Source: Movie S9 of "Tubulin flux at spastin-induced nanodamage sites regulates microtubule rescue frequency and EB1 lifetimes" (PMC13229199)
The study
The authors use purified proteins and TIRF microscopy, plus some cell experiments, to study how spastin, which pulls tubulin subunits out of microtubules, affects the lattice when soluble tubulin is available, and what the end-binding protein EB1 recognises there.

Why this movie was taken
It belongs to a set comparing wild-type tubulin with two GTP-hydrolysis mutants. Here the soluble tubulin is recombinant α1A/βIII carrying α-tubulin E254D, which hydrolyses GTP about fourfold more slowly. GMPCPP-stabilised, HiLyte647-labelled microtubules were fixed to the glass and treated with spastin and ATP, with severing kept very rare. The enzyme was removed, then E254D tubulin and 100 nM EB1-GFP were added. Left panel (MTs): microtubules. Right panel: EB1-GFP in the same field. The soluble tubulin has no channel of its own. Arrows are the authors' annotations: cyan ("Growth") for EB1 at microtubule ends, magenta ("Repair") for EB1 along microtubules. The clock runs from 0.0 to 79.8 s; scale bar 5 µm. The tubulin concentration in this movie is not stated (1 or 2.5 µM in the related figure).

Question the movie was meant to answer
Where on spastin-treated microtubules does EB1 signal appear with this slow-hydrolysing tubulin, and how does it behave over time?

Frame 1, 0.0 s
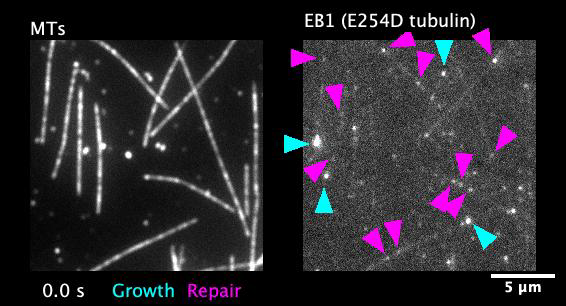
Spastin-treated microtubules are being tested for places where new tubulin enters the polymer. Spastin, an AAA ATPase, uses ATP to pull tubulin out of the wall. If the microtubule does not break, soluble dimers can fill the gap, and dimers can also add to free ends. EB1 binds between protofilaments near the β-tubulin nucleotide site and is known to favour freshly assembled lattice before hydrolysis and phosphate release are complete. E254D alters the catalytic glutamate of α-tubulin, so its EB1-binding state should last longer. Because the enzyme is gone, the movie probes refilling and growth after damage.

The microtubules are mostly continuous, so any damage is below optical resolution. EB1 is already concentrated at several ends, most strongly in a bright, slightly elongated cluster on the leftmost microtubule, and in smaller, mostly dimmer spots along shafts. Incorporation therefore probably began before the clock's zero. Faint EB1 along a few shafts fits weak binding to the GMPCPP lattice itself.

The new tubulin is unlabelled, so "repair" is inferred from EB1. Some spots could be EB1 on exposed lattice edges or stuck to glass, and one frame cannot show growth or persistence.

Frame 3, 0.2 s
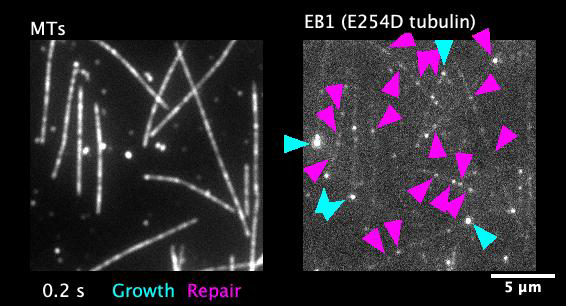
EB1 is exchanging on the microtubules within a fraction of a second, while some of its binding sites stay occupied. The third microtubule from the left, whose lower end carried no distinct spot at 0.0 s, now has a bright EB1 spot there. Dim spots have also appeared on shafts, including the fourth microtubule and the curved one, while a spot on the upper diagonal microtubule has almost gone. EB1 persists at the leftmost microtubule's end cluster and the two other clear ends.

At 1–2.5 µM tubulin, growth should add roughly one layer of dimers or less in 0.2 s, so the new signal is probably a few EB1 molecules landing on sites that already existed, consistent with the rapid EB1 exchange known at microtubule tips in other reconstitutions [PMC6398475]. The extra "Repair" arrows therefore need not mean new repair. Recurrence at the same places would separate E254D patches from chance binding to the GMPCPP lattice. Whether the labelled lattice itself changes cannot be read here, because the microtubule panel repeats one still image.

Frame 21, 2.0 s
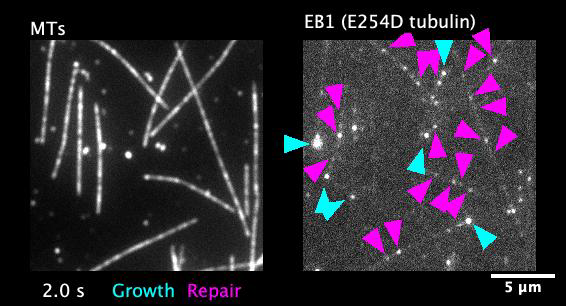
EB1 keeps exchanging on sites that appear to stay put, which partly answers the question of chance binding. On the long diagonal microtubule, a mid-shaft spot appears at 0.4 s, is lost, and returns to the same place at 1.6 and 2.0 s. The upper diagonal microtubule likewise regains EB1 near its lower end. Two neighbouring spots on the curved microtubule stay prominent through 1.6 s, then dim. Return to fixed positions favours small patches with few binding sites, probably inserted E254D tubulin, though exposed lattice edges could do the same. The fourth microtubule's spot, by contrast, disappears within the first second and does not recur, so it may have been chance binding.

EB1 stays more continuously at the leftmost cluster and several other ends, as expected if they hold more sites. One newly marked "Growth" end already carried EB1 at 0.2 s. No end visibly advances, but growth over 1.8 s would probably be below optical resolution.

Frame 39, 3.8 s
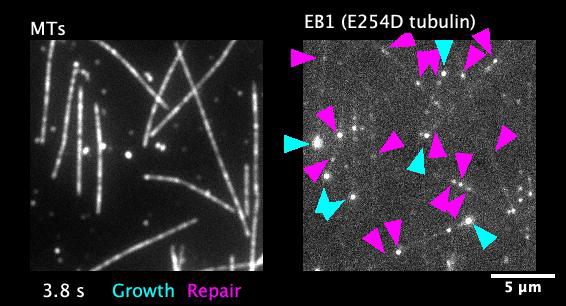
EB1 now sorts the shaft sites by how well they hold it, while ends remain its most dependable targets. The second microtubule carries a shaft spot that stays filled throughout, almost as steadily as an end. The curved microtubule's neighbouring pair, which had dimmed, is clear again by 3.2 s and still present at 3.8 s. Such sites probably hold several inserted E254D dimers, so some EB1 is usually bound even as individual molecules leave. Persistence here does not measure hydrolysis, which should act more slowly than this exchange.

Other sites empty: the long diagonal microtubule's recurrent mid-shaft spot is gone by 2.4 s, yet EB1 lands nearer that microtubule's upper end at 2.8 s and again at 3.8 s. The fourth microtubule shows only faint, brief signals at different heights, still consistent with chance binding.

The crossing diagonal's lower end dims at 2.6 s and recovers by 2.8 s, too briefly to imply lattice loss and regrowth. No end visibly advances.

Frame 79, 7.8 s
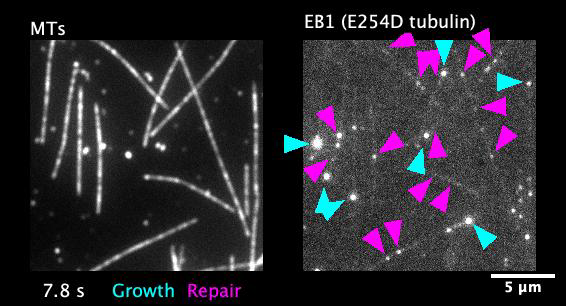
Individual repair candidates are filling and refilling at fixed points. On the long diagonal microtubule EB1 now favours a site about 1.3 µm further down than the one visited at 0.4-2.0 s: the lower site, glimpsed at 0.4 s, fills weakly from about 5 s and more clearly through 7.8 s, while the earlier one does not return. A third site, higher on that shaft, fills weakly and intermittently.

The second microtubule gains a lower neighbour to its steady shaft spot at about 5 s and keeps it, so either E254D tubulin has been inserted there during the movie or an older patch has become occupied. The fourth microtubule's shaft also shows EB1 repeatedly at one height from about 5 s, brightest at 7.8 s, which favours a real patch over chance binding. The curved microtubule's group fades by 5.2 s, recovers briefly at 6.4 s and is nearly gone at 7.8 s. Such returns to the same point are better explained by EB1 turnover over few sites than by loss of the EB1-binding state.

Ends stay the best-filled targets. EB1 at the right-hand microtubule's upper end at 7.8 s had already flashed at about 2.6, 4 and 6.5 s, so it is a recurring tip site rather than one landing; no end measurably lengthens yet.

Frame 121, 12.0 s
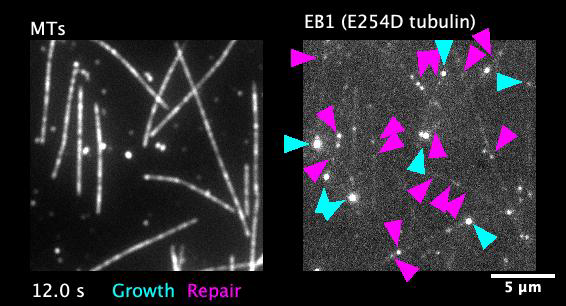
EB1 keeps revisiting the same lattice patches, most of which show turnover over seconds without obvious loss of binding sites. The long diagonal microtubule's mid-shaft site empties by about 9 s, then refills by 11.2 s, with a second spot just above it at 12.0 s. The fourth microtubule's site dims, brightens at 10.6 s and fades again, strengthening the case for a real patch, while the curved microtubule's group recovers around 10-11 s before weakening.

Two sites become strongly occupied at about 8.3 s and stay so: one on the upper shaft of a crossing diagonal, which had been weakly filled, and one near the upper diagonal's lower end. Further E254D addition or higher EB1 occupancy could explain either rise.

The long diagonal's lower end also starts to hold EB1 at about 10 s, making it a newly active end. The right-hand microtubule's upper end keeps flickering at one place, making a single chance landing less likely, but is faint at 12.0 s. Since added tubulin is unlabelled, growth would have to appear as outward EB1 movement; any shift at the persistently occupied ends is still close to the measurement limit.

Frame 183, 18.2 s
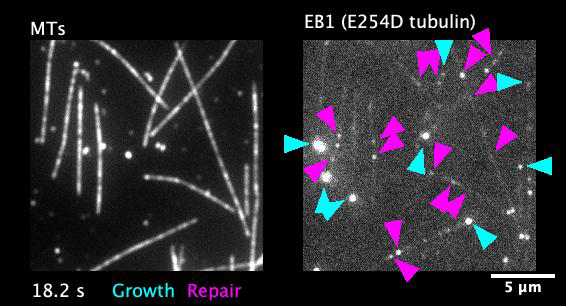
Two microtubule ends are gaining EB1 while some of the strongest shaft sites are losing it, probably because ends can keep adding E254D dimers whereas a repair patch is limited by the size of its gap. EB1 strengthens at the second microtubule's lower end from about 14 s. The leftmost end's cluster enlarges and by 18.2 s reaches farther past the labelled tip, its centre now lying about 0.15 µm beyond its first position, the best hint so far of extension. The short microtubule beside the right-hand one gains EB1 at its upper end at about 16.6 s and keeps it.

The third microtubule's mid-shaft spot and the lowest diagonal's shaft spot, both bright since the first seconds, have sunk below half by 15 s and stay low. Loss of binding sites as E254D hydrolyses GTP is a good candidate: its rate, about a quarter of the wild-type 0.2 per second [PMC7018511], gives a lifetime near 20 s. Bleaching is less likely while ends brighten.

On the long diagonal microtubule, the upper-shaft site fills progressively from about 16 s, as its mid-shaft site is mostly weak. A long-lived spot on the neighbouring crossing diagonal, marked "Growth", dims and is nearly gone by 18.2 s; whether it refills would help separate EB1 turnover from loss of binding sites.

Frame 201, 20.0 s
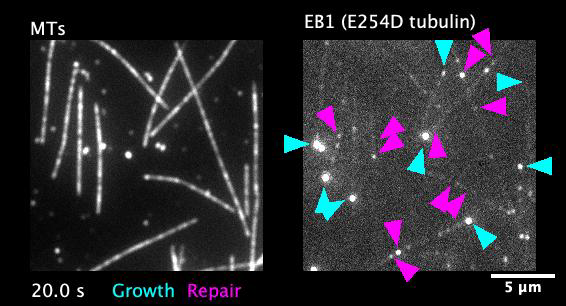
EB1 has refilled the "Growth"-marked site on the crossing diagonal, answering the last note's question. The site was almost empty at 18.2-18.4 s, regains EB1 at 18.6 s and largely holds it through 20.0 s, so its brief emptying is better explained by EB1 turnover than by loss of binding sites through GTP hydrolysis. On the long diagonal microtubule, the recently filled upper-shaft site stays bright while its mid-shaft site is only faintly and intermittently occupied, so patches on one lattice differ in capacity, perhaps because they contain different amounts of E254D tubulin.

The second microtubule's steady shaft spot dims at 20.0 s, and the curved microtubule's group brightens at 19.6 s, then nearly empties.

EB1 stays at the main ends, including the short microtubule's upper end. The leftmost cluster resolves into two foci, one near its first position and one farther out. It gains no further length within these 2 s, but its centre still lies about 0.15-0.2 µm beyond where it began, so the hint of extension stands. A mobile unlabelled tip is still possible.

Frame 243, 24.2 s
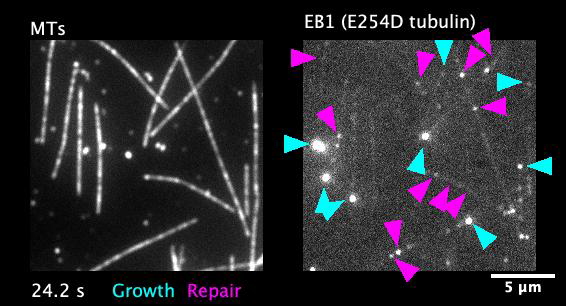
Repair patches on the same lattice are cycling independently, as expected if EB1 binds and leaves a few sites in each. On the long diagonal microtubule, EB1 returns by 23.6 s to the site above mid-shaft that it had visited at 5-11 s, brightest at 24.2 s, while the upper-shaft site stays occupied throughout. The mid-shaft site, about 4 µm lower, goes the other way: after a last weak filling around 19-20.5 s it holds almost nothing, so that patch may be losing its binding sites. The fourth microtubule's site is bright at 22.0-22.8 s and empty by 23.6 s. On the second microtubule's shaft, the spot and its lower neighbour are both occupied and now about equally bright.

The crossing diagonal's "Growth" site flickers from 22.8 s, nearly empty at 23.6 and 24.2 s but bright in between, which is turnover rather than decay. Labelled lattice appears to continue past it, so these frames do not show that it is a growing end.

Weak landings on the curved and upper diagonal microtubules could be chance binding. The leftmost cluster's two foci merge and brighten, and its centre now lies roughly 0.2-0.25 µm farther out than in the first seconds, so extension has become the better explanation.

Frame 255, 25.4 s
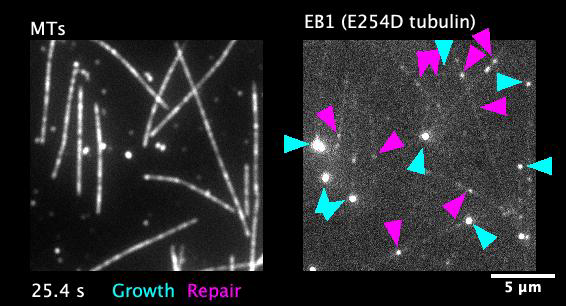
EB1 turnover continues to set which repair patches are visible, with several shaft sites emptying or refilling within 1.2 s. The fourth microtubule's site, empty at 23.6 s, weakly regains EB1 from 24.4 s and holds a faint signal through 25.4 s, so that earlier blank was not the end of its binding sites. On the long diagonal microtubule, EB1 leaves the site above mid-shaft that was bright at 24.2 s and thins slightly at the upper-shaft site, which remains its steadiest. This fits random unbinding from a few E254D sites; only prolonged failure to refill would suggest hydrolysis.

The right-hand microtubule's upper end, faint at 24.2 s, is clearly occupied at 25.4 s, at the same place as in earlier episodes. It probably has a small tip patch, but this return is not evidence of growth. The larger end clusters stay filled, and 1.2 s is too short to show growth of a few nanometres per second. A spot on the third microtubule's shaft at 25.4 s could be a chance landing.

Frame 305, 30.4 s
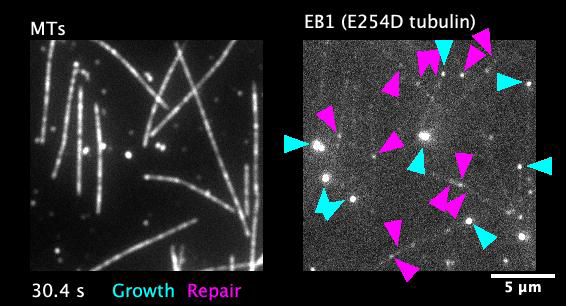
EB1 turnover again exposes sites that looked spent. The crossing diagonal's "Growth" site, half-filled and flickering since 23.6 s, is well occupied again from about 27.4 s and holds EB1 through 30.4 s, so its dimming did not reflect permanent loss of binding sites. The fourth microtubule's site flickers but stays in use, whereas the third microtubule's shaft spot is gone by 26.2 s and does not reappear, consistent with a chance landing.

Where the crossing diagonal meets the upper diagonal, a spot first seen in the opening seconds returns at 26.6 s and is held to the end of the interval, so that place is a reusable site after some 20 s of emptiness. The upper diagonal's main shaft site, nearly empty since about 26 s, refills at about 30 s.

On the curved microtubule, EB1 leaves by 26.2 s, returns weakly from about 27.5 s and forms a short band at 30.4 s. Several neighbouring E254D patches filling together could produce this, but so could weak EB1 binding to GMPCPP lattice, which faintly outlines the upper diagonal at 28.0 s.

EB1 at the other crossing diagonal's lower end broadens and brightens. Added tubulin is likely, though the neighbouring microtubule lies close enough to contribute.

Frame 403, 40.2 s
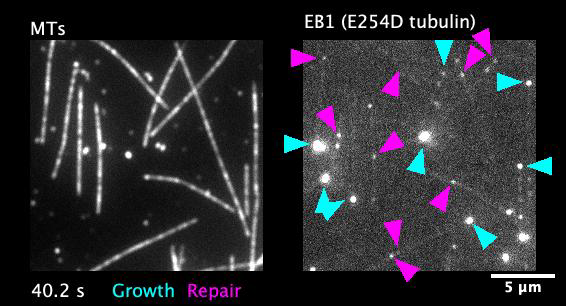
EB1 is building up at several ends as well as cycling through repair sites, and the ends probably gain binding sites because they keep adding E254D dimers. Movement now supports this: EB1 at the leftmost, second and third microtubules' ends lies roughly 0.15-0.3 µm farther out than at about 8 s, a creep of a few nanometres per second. The upper end of the short microtubule at the bottom edge brightens progressively and shifts outward, which fits the same growth. The curved microtubule's lower end, weaker since the mid-teens, refills by 33.6 s and keeps its EB1.

The second microtubule's shaft site fades gradually, to about a third of its strength at 15-20 s, though it and its lower neighbour both flare at 40.2 s; slow hydrolysis with residual binding fits this better than turnover alone. The fourth microtubule's shaft site is lost by 36.8 s and regained by 38.6 s, and from 38.0 s EB1 settles at that microtubule's upper end. The long diagonal's upper-shaft site and the crossing diagonal's "Growth" site dim only modestly at 40.2 s, while the upper diagonal's main site is held to about 39 s and then empties. Faint, intermittent EB1 on the leftmost microtubule's upper shaft could be a small patch or chance binding.

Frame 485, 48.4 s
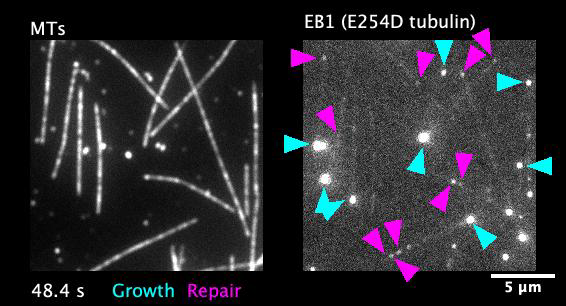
EB1 is still finding binding sites on the shafts beyond 48 s, so some candidate patches still offer EB1-binding lattice. The curved microtubule regains a neighbouring pair from about 43 s, and EB1 stays at the first site throughout. On the crossing diagonal, EB1 refills the "Growth" site unevenly and is brightest at 48.4 s. The leftmost microtubule's upper-shaft site is now filled at one height for seconds at a time, favouring a small patch over chance binding.

The fourth microtubule's upper end holds EB1 continuously, brightest at 44-46 s, until it vanishes within one 0.2 s step at about 47.4 s. So abrupt a loss fits the departure of one or a few long-bound EB1 molecules better than gradual loss of sites.

Other sites go the opposite way: EB1 thins on the second microtubule's shaft from 41.6 s, and the fourth's shaft site is mostly empty. Slow hydrolysis probably contributes. The right-hand microtubule's lower-shaft site, weakly occupied since the start, brightens sharply at about 43 s, perhaps through late insertion.

The bottom-edge microtubule's end has now moved about 0.2 µm outward since 20 s, which supports growth there, and the larger ends keep creeping outward too slowly to see within 8 s.

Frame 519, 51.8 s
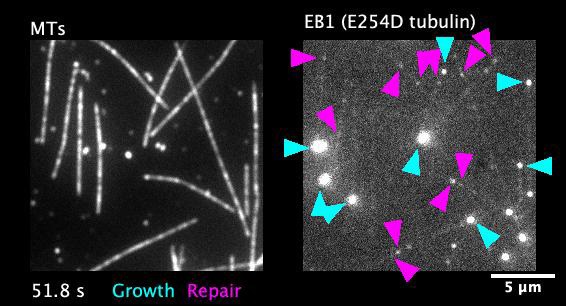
EB1 continues to exchange faster than these patches could plausibly hydrolyse and re-form. The crossing diagonal's "Growth" site dips for a single 0.2 s step at 49.6 s, is bright again by 49.8 s and then flickers around a high level. The long diagonal's upper-shaft site weakens toward 51.8 s, so each patch seems to gain and lose EB1 independently.

About 0.8 µm below the "Growth" site, EB1 returns from 50.0 s through 51.8 s to a weaker spot that was clearly occupied during the first 18 s and faint afterwards. A long gap followed by return to one place favours a lasting patch over a chance landing, although new tubulin inserted beside the old would look the same. On the upper diagonal, EB1 flickers at the main shaft site, and a higher spot at 51.8 s also lies where EB1 had been before, at 0-2 s and 30-43 s, so it need not be chance.

The curved microtubule's first site holds EB1 throughout, with its neighbour flickering. The lowest diagonal loses its outermost spot by 49.6 s.

The leftmost end's cluster enlarges and the third microtubule's end broadens slightly, indicating more EB1 at these ends; about 3 s is too short to resolve their slow advance.

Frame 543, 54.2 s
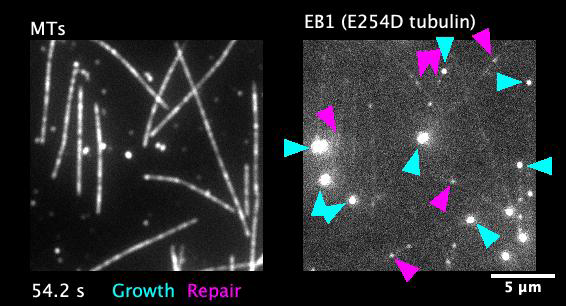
EB1 returns to the fourth microtubule's upper end, last filled until about 47.4 s: after weak flickers it brightens by 53.0 s and is fading but still in place at 54.2 s. Repeated occupancy at one point over tens of seconds favours a small group of binding sites, perhaps a few E254D dimers added at the tip, but without outward movement this is not evidence of growth. That microtubule's shaft gains EB1 only briefly, at 52.2 s.

Elsewhere, turnover still dominates. The crossing diagonal's "Growth" site stays filled apart from a dip at 52.2-52.4 s, and its signal now sits slightly farther along the axis, away from its weaker neighbour, which fades. EB1 brightens at the long diagonal's upper-shaft site at 53.4 s, then leaves by 54.2 s, and the curved microtubule's first site nearly empties and refills. Faint EB1 outlining some shafts around 53.4 s fits weak GMPCPP binding, so the crossing diagonal's new mid-shaft spot at 54.2 s could be chance.

EB1 at the third microtubule's end shrinks from 52.6 s, so part of its earlier broadening was fluctuating occupancy; its centre nevertheless lies about 0.2 µm beyond its position in the first seconds.

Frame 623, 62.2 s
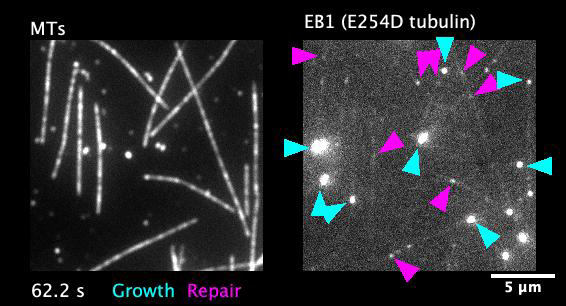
EB1 is still finding binding sites on the shafts after a minute. If E254D hydrolyses about four times more slowly than the wild-type 0.2 per second [PMC7018511], only about one dimer in twenty inserted at the start should still be unhydrolysed, so these sites probably include later insertions, unusually slow patches or exposed edges. On the fourth microtubule's shaft EB1 uses two places: a new one, brightest at 60.8 s and gone by about 62 s, and the older site about 1.2 µm below, refilled from 59.4 s. Its upper end is held until about 59 s. The upper diagonal's main shaft site refills strongly from 54.6 s, so its earlier weak spell was not permanent loss.

High on the second microtubule, EB1 returns from about 57 s to a height it used faintly early on, while its mid-shaft site stays faint. The crossing diagonal's mid-shaft spot is gone by 55.6 s but recurs faintly around 58-61 s, leaving a small patch and weak GMPCPP binding both possible.

The clearest change at an end is on the other crossing diagonal, where EB1 turns from a broad, haloed cluster into a narrower one stretched along the microtubule axis. A floppy growing tip settling onto the glass could explain this. The crossing diagonal's "Growth" site stays filled and now lies about 0.2 µm from its first position.

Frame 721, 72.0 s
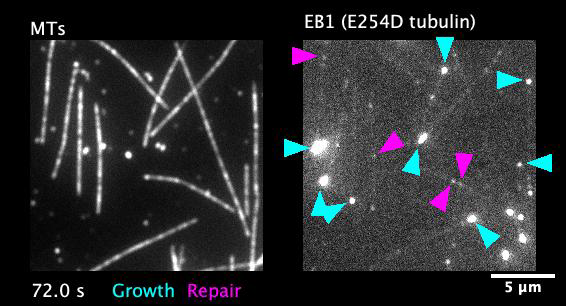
EB1 has settled again on the point where the crossing diagonal meets the upper diagonal: it is clear from about 67 s and still filled at 72.0 s. This is not the mid-shaft spot seen at 54-61 s, which lay about 0.5 µm lower, but the place held in the first seconds and again at 26.6-31 s. Three long visits to one point favour a local patch, probably of inserted E254D tubulin, although exposed lattice edges or the crossing itself remain possible. Diffuse EB1 along both crossing diagonals at 72.0 s fits weak GMPCPP binding, and the spot stands out above it.

Other patches still bind after more than a minute. The fourth microtubule's site refills from about 68 s, and the curved microtubule's neighbouring pair holds from 67.2 s. The long diagonal's upper-shaft and the upper diagonal's sites brighten around 70 s, then largely empty.

The short microtubule's lower-end spot, present on and off since about 15 s, brightens strongly from about 66-67 s without moving; late addition there or on the adjacent long diagonal could explain it. The same microtubule's upper end has been losing EB1 gradually since about 60 s. The other main ends go on creeping outward by a few nanometres per second, below what 10 s can show clearly.

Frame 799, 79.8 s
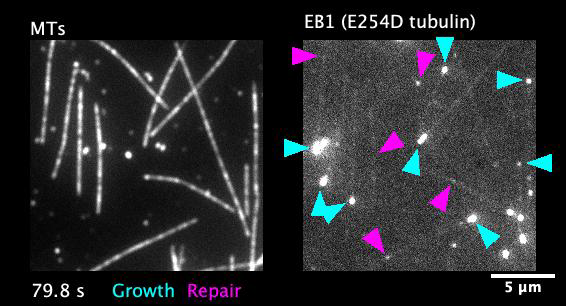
EB1 is still finding binding sites along the shafts as the movie ends near 80 s, mostly with exchange at patches rather than spread along the lattice. The clearest gain is on the upper diagonal microtubule, where EB1 appears faintly by 74.6 s, strengthens from 77.2 s and is brightest at 79.8 s without moving. This is the main site it has used since the start, so fuller occupancy or late top-up of an older patch fits better than a new repair. The lowest diagonal's shaft also holds a weak spot from 74.6 s onward.

Other sites empty. The crossing spot on the crossing diagonal fades by 76.0 s; it lies so close to the upper diagonal that its assignment to one microtubule is uncertain. The curved microtubule's pair dwindles to one faint spot, and the fourth microtubule's site returns at 78.4 s, then is lost. Several shaft spots that were steady in the first 20 s, on the second and third microtubules and the lowest diagonal, are no longer seen.

Main ends remain the best-filled targets, and most now carry EB1 about 0.25-0.4 µm beyond its early positions, so they have grown. Overall, recurrent EB1 binding fits E254D patches that lose their binding sites slowly, but without labelled tubulin this movie alone cannot prove repair or measure hydrolysis.

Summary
Spastin removes tubulin from microtubule walls, and soluble E254D dimers can then fill gaps or extend ends. EB1 reports candidate sites while its molecules exchange rapidly. EB1 already marked ends and shafts at 0.0 s, so incorporation probably began earlier. Shaft sites then emptied and refilled in place; the fourth microtubule's site, for example, was empty at 23.6 s and back by 25.2 s. Many early shaft sites also faded for good: the bright ones on the second and third microtubules and the lowest diagonal fell with time constants of roughly 8-20 s. Others were still reused after 70 s.

Ends behaved differently. EB1 at most of them strengthened, and from the first 10 s to the last it moved outward by about 0.25-0.4 µm at the leftmost, second, third, crossing-diagonal, lowest-diagonal and right-hand ends, and slightly more at the bottom edge. The directions differ and shaft spots stay within about 0.1 µm, which excludes stage drift. The ends therefore grow at about 3-6 nm per second. Changes in the labelled lattice cannot be judged, because the microtubule panel is one still image.

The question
Where: EB1 appears at ends, bright and persistent, and at discrete shaft sites, dimmer and intermittent (0.0, 7.8 and 25.4 s). How: end signals brighten and creep outward (compare 7.8, 51.8 and 79.8 s), whereas shaft spots recur without moving and become fewer. The authors' "Repair" arrows fall from about 17 in the first seconds to about 6 in the last 20 s, while "Growth" arrows rise from about 5 to 8. In the companion wild-type movie, repair marks are few (about 1-4 at a time) and none marks growth. With E254A tubulin, repair marks accumulate to about 10 by 40 s and then stay. The order, transient, slowly lost, stable, is what slower GTP hydrolysis predicts, although damage and tubulin concentration may not be matched. The crossing diagonal's "Growth" spot shifts about 0.3 µm, mostly after 45 s, so growth explains it better than a fixed patch, although labelled lattice continues beyond it. Repair remains an inference because the E254D tubulin is unlabelled.

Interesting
1. Shaft sites lose EB1 on the timescale expected for E254D. Spots detected in the first 8 s fall to about a third of their median strength by 50 s, and many bright ones decay with time constants of 8-20 s; other work puts E254D hydrolysis at about a quarter of 0.2 per second, a lifetime near 20 s [PMC7018511]. Over the same kind of recording, about nine in ten E254A sites found at 24-32 s keep at least half their signal, which argues against bleaching. Moderately sure; picking bright sites exaggerates any decline, and finished repair would also stop new signal. Test: labelled E254D tubulin, to see whether the patch stays while EB1 leaves.

2. Some sites still bind EB1 after 60-80 s, longer than most inserted E254D should remain unhydrolysed. Late insertion, slow patches or exposed protofilament edges, which EB1 binds quickly [PMC10883673], could explain them. Low confidence. Test: wash out free tubulin and follow the survivors.

3. The second and third microtubules carry strong, advancing EB1 only at the lower end. These may be plus ends. Moderately sure. Test: mark polarity with kinesin-1.

4. EB1 at the crossing diagonal's lower end is a broad, haloed cluster until about 56 s, then becomes narrow and stretched along the axis by 66-80 s. A long E254D cap whose floppy tip settles onto the glass could explain this. Low confidence: the spot saturates the display and a neighbouring microtubule could contribute. Test: compare EB1 profiles with wild-type tubulin at matched growth speeds.

